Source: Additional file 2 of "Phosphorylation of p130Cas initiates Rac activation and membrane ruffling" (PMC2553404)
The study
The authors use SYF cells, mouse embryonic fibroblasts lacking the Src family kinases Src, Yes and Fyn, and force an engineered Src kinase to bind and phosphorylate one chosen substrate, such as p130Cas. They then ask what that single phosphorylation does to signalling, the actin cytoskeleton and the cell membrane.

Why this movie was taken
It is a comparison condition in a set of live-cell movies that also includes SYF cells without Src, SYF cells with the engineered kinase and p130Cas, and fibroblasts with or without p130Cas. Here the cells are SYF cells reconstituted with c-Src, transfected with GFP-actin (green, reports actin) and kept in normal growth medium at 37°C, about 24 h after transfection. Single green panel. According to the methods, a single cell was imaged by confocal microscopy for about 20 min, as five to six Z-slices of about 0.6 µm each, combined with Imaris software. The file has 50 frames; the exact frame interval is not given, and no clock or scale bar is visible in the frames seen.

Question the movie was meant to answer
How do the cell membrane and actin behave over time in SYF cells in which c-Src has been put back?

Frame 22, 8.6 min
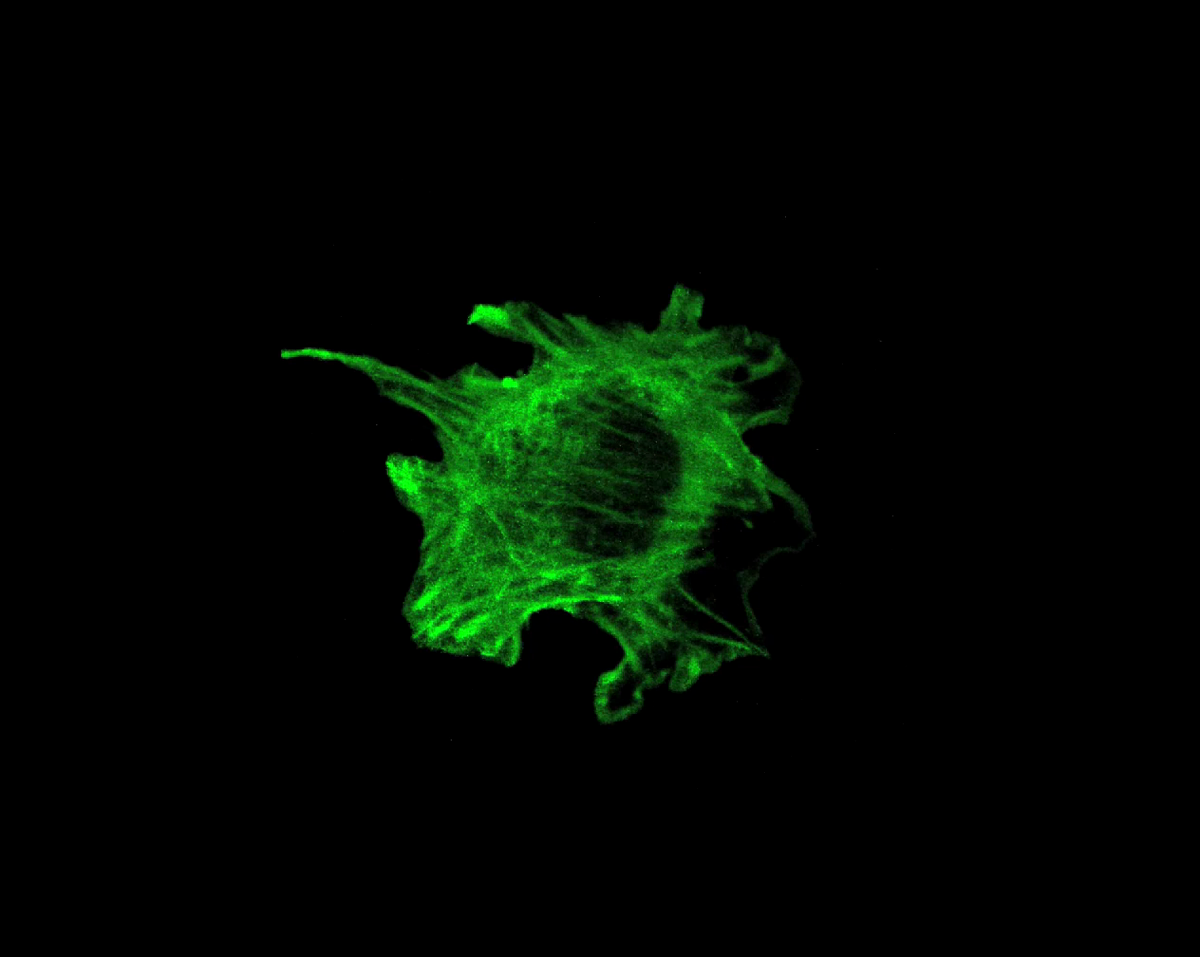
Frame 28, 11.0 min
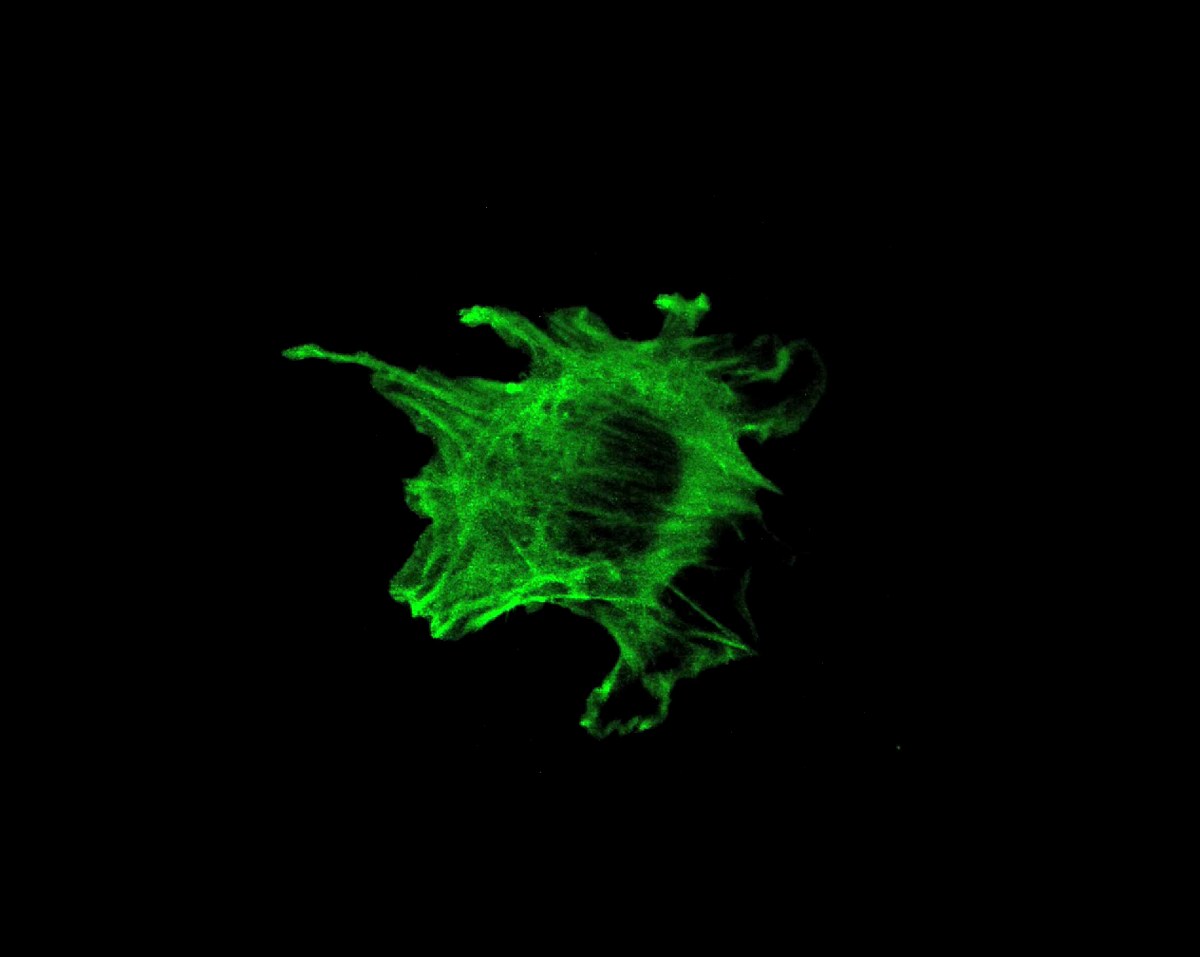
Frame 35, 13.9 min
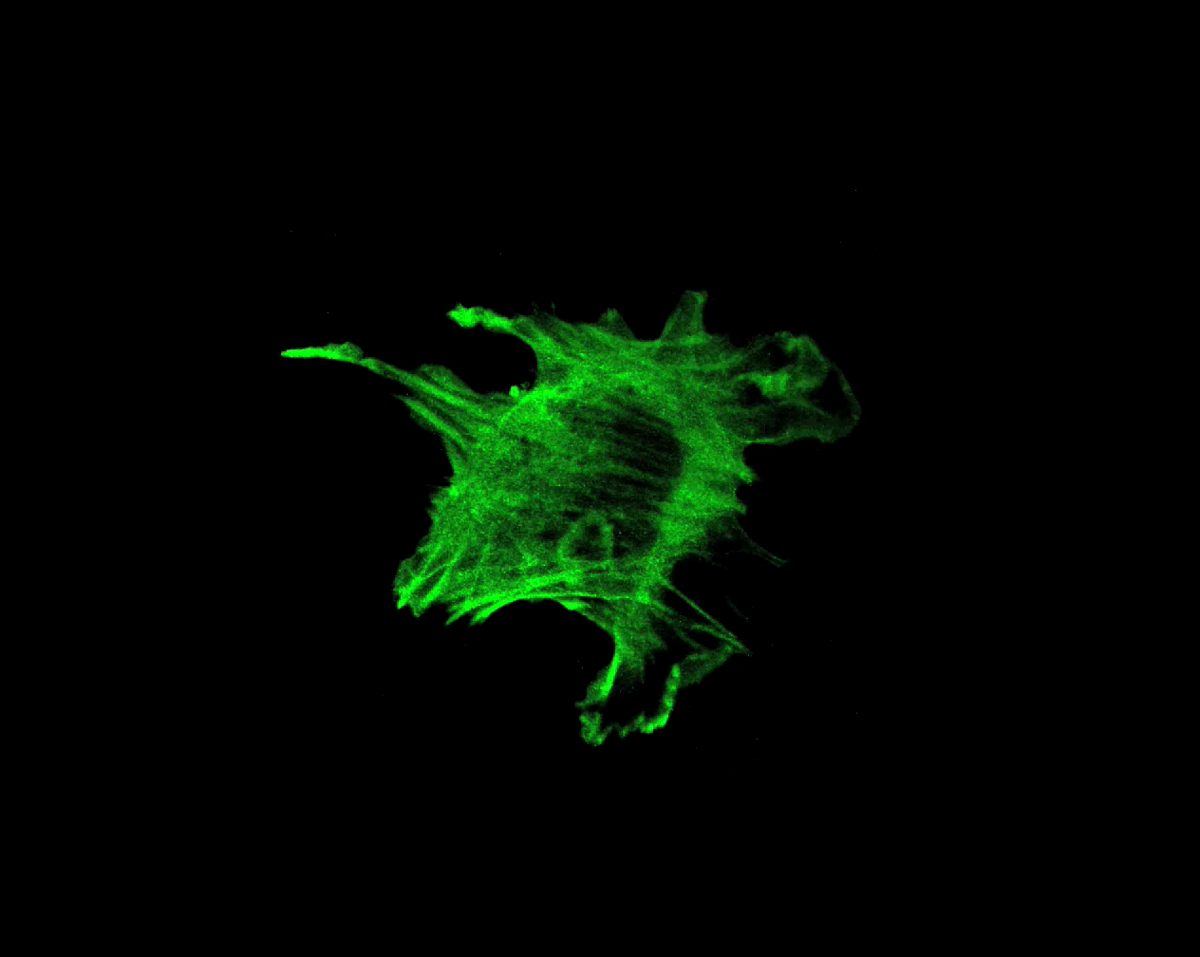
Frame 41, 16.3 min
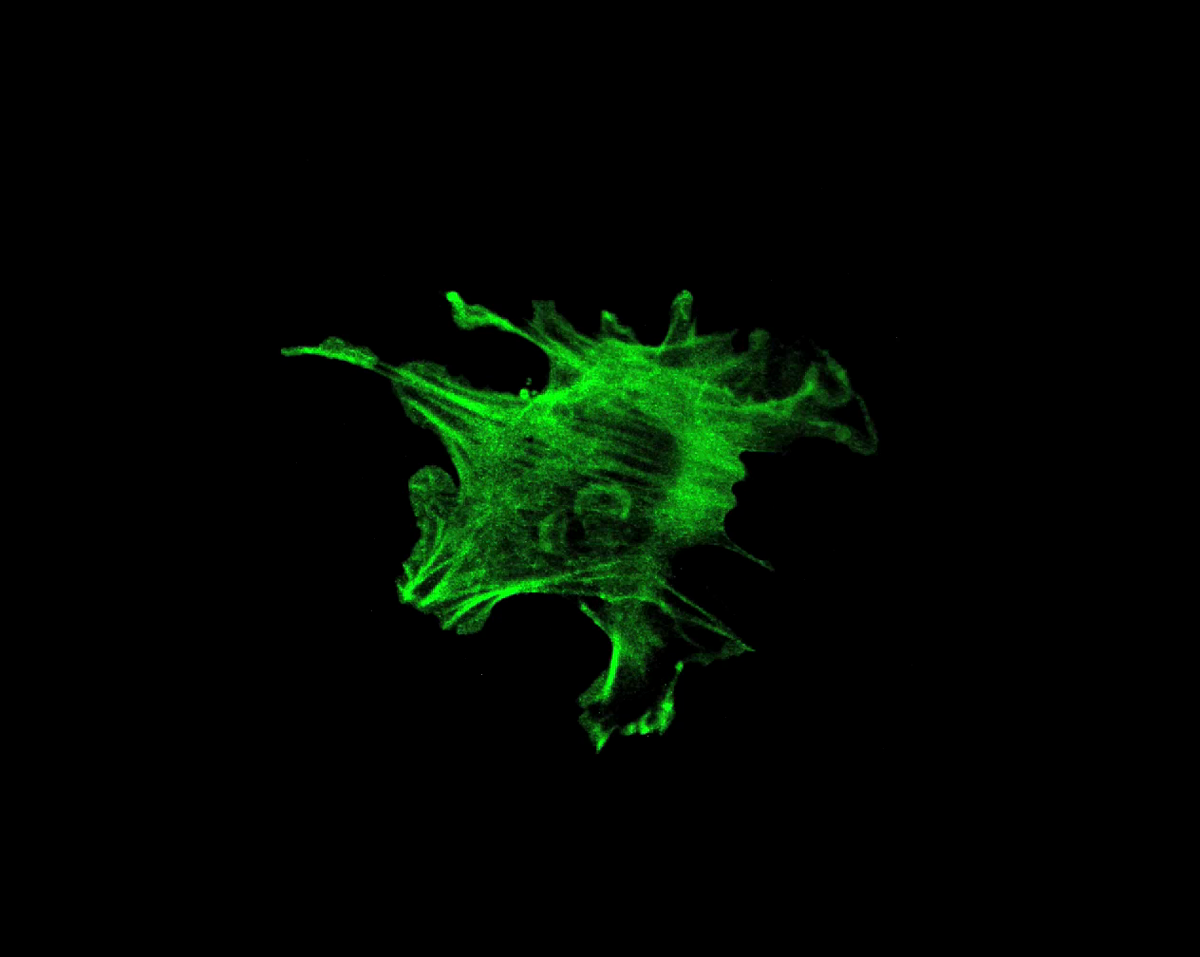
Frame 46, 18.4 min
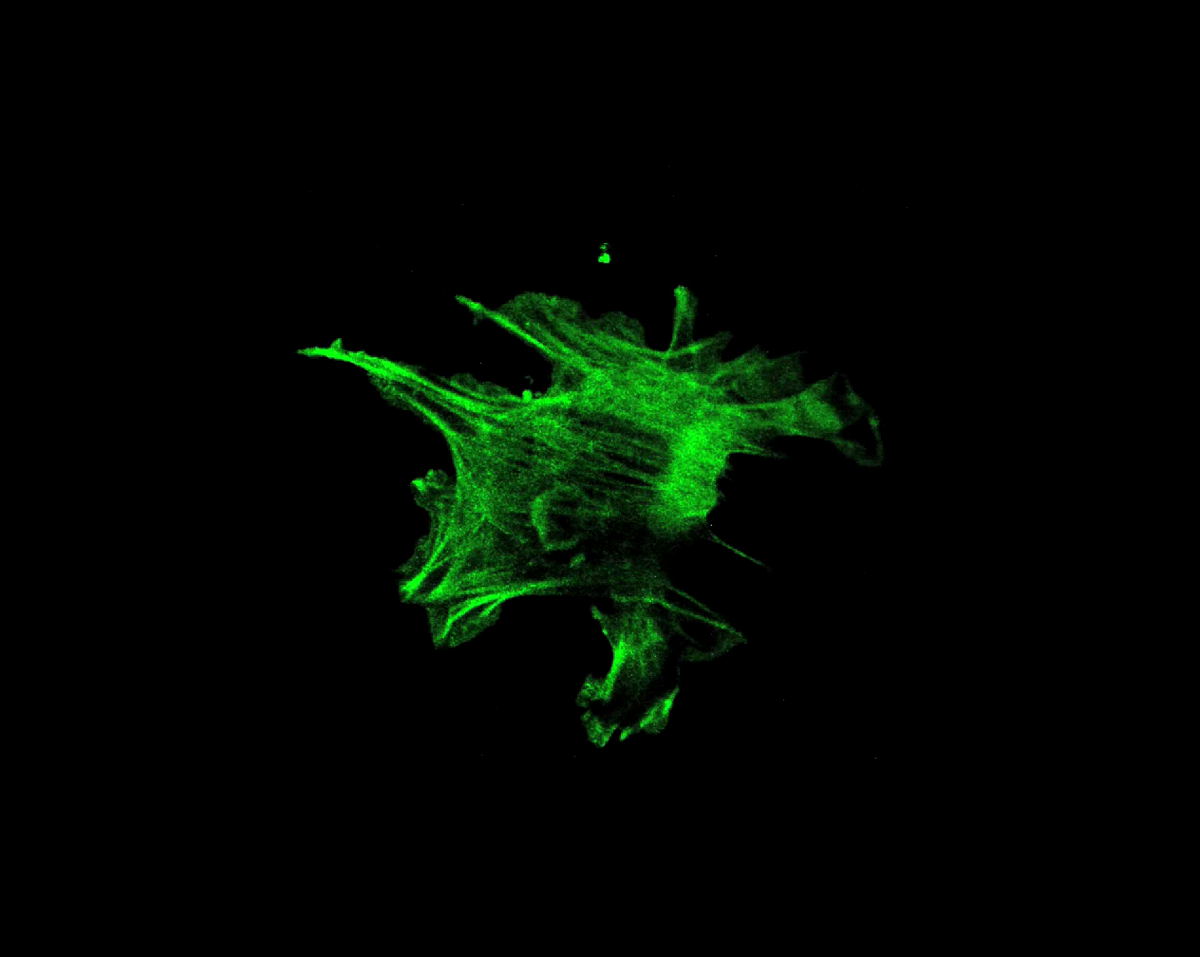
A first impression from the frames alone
The first actin ring starts at the end of a thick bundle and grows lopsidedly toward the nucleus. From about 10.6 to 11.4 min a small loop appears at the inner end of a thick bundle lying just inside the concave-margin cable. Its base stays on that bundle while its far front moves into the nuclear region, until about 15 min. A freely nucleated wave would be expected to expand on all sides, so growth from a bundle end suggests that the bundle, its adhesion or a local loss of tension triggers branched assembly there. Circular dorsal ruffles and adhesive actin waves are the candidate structures. The trigger is inference, and position next to the bundle could be chance.

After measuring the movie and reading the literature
Actin ring starts where a bundle had faded
In one mouse fibroblast with Src restored, an actin arc arose at the end of a thick actin bundle that had partly faded about three minutes earlier and spread on only two sides, but this was one of three rings and nothing in the movie tests whether the bundle caused it.

What cannot be shown comes first. The claim that a bundle end triggers the ring needs ring starts mapped in many cells, adhesion and Arp2/3 markers, separated Z-slices and bundle cutting. None is possible with this file. The evidence is one cell and one ring at a bundle end, out of three rings.

The first reader's description holds. A small actin patch appears at the right end of a thick bundle near frame 26, bends into an arc and becomes a loop by about frame 30. Its far side advances over the nuclear region at 5.1 px per frame for 13 frames. The left side moves 3.0 px per frame and the right side stalls in a dark field, so the asymmetry is real there. The base stays in the bundle zone, where any downward front would be hidden.

One detail was missed. The bundle had run further right until frames 17-18. Its distal part then faded, leaving an end near x=589 about three minutes before the arc. This is the largest local interior loss before frame 36 at all four detection settings, at the spot where the ring starts. That favours the reader's loss-of-tension idea. Against it, at one setting eight such losses began before frame 26 and only this one was followed by a ring, and intensity is not tension.

The argument from shape is weak. Ring 1 breaks up at frames 39-42, followed by a new arc and a third ring. The third starts about 54 px from the bundle and is one-sided too. It may be a daughter of the first and lies about 40 px from another fading region, so it shows only that a bundle base is not needed. Published dorsal ruffles also become asymmetric near the nucleus or edge, and pinned fronts are modelled.

The structure is inferred. If the nucleus is 15-20 um long, the front moves at 1.3-1.7 um per minute, like published ventral waves and slower than published dorsal ruffles. I favour a ventral wave; the merged slices leave the surface open.

None of four sister movies shows an isolated expanding ring, with one cell per condition. The source text reports ruffles, lamellipodia and actin reorganization; Figures 2 and 3 show no ring.

Verdict: observation confirmed in one cell; trigger untested; a new case of a known kind, with the order 'bundle fades, then ring' as the one lead.

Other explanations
1. Bundle end or local loss of actin/tension triggers branched assembly (about 25%; a trigger, so it can coexist with the wave identity). FOR: the distal-bundle fading is the largest local interior loss before frame 36 at all four detection settings, and lies at the onset spot. The summed strip also fell (110 to 95, frames 17-19), so this is not only transfer to the neighbouring cable, which brightened only later (97 to 139, frames 19-23). A second loss near (544,562), frames 36-41, lies about 40 px from the third ring's start, although it includes ring 1 leaving and general thinning. AGAINST: at one setting, 8 loss regions began before frame 26 and only this 1 was followed by a ring there; about 3 min passed between fading and ring; the bundle tip was as bright at frame 17 (143) as at 26 (141) without a ring. No tension, adhesion or Arp2/3 readout.
2. Chance position. Half of the interior lies within 10 px of a bright ridge; 22-50% of interior points are as close to a detected bundle endpoint as the onset is, depending on threshold. The detector does not isolate the thick bundle, so this neither proves nor excludes chance.
3. Circular dorsal ruffle as identity (about 20%). For: ring, Src/Rac setting, depletion, splitting. Against: inferred slow speed, crosses the nucleus.
4. Podosome rosette (about 5%): no dots resolved.
5. Masking by bright bundles: possible for the lower edge only.
6. Focus, merge or display artefact (<3%).

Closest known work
Nearest: PMC3206032 (passages opened): Arp2/3-rich ventral F-actin waves away from the cell edge in U2OS and mouse fibroblasts. Same: moving front, similar inferred speed. Differs: TIRF proves the surface; no start at a bundle end in the passages read.
PMC4289068 (passages opened): dorsal ruffles on fibroblasts start from points, become asymmetric near nucleus or edge, split. Same: asymmetry, splitting, depletion. Differs: faster, usually avoids nucleus, not tied to bundles.
PMC5481797 (passages opened): bistable fronts started by a local perturbation, stress fibres depleted inside, pinned fronts. Differs: stress-fibre loss is a result, not a preceding event.
PMC5765046 (passages opened): podosome rosettes in Src-transformed cells, de novo or by fission. Differs: podosomes, transformed cells.
LEFT AS NEW: one event in which bundle fading precedes a ring at the same place. Searches 20, 27, 28, 32, 33, 35 found no direct report, titles and abstracts only; podosome onset near stress-fibre ends is known to me from memory only and was not checked.

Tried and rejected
Masking as the whole cause of asymmetry: rejected, right edge stalls in a dark field. Bundle base as a requirement for one-sided growth: not supported, ring 3, but one possibly daughter ring. My first draft said the neighbouring cable brightened at the same time as the bundle faded, making rearrangement equally likely: corrected, that brightening came later and the strip total fell. My first draft's 40% fading used the frame-13 peak; from frame 17 it is about 27%. Endpoint chance statistic: threshold-dependent, not usable. Left edge before frame 33: tracker jumped to cytoplasm. Ring 3's right edge: unreliable.

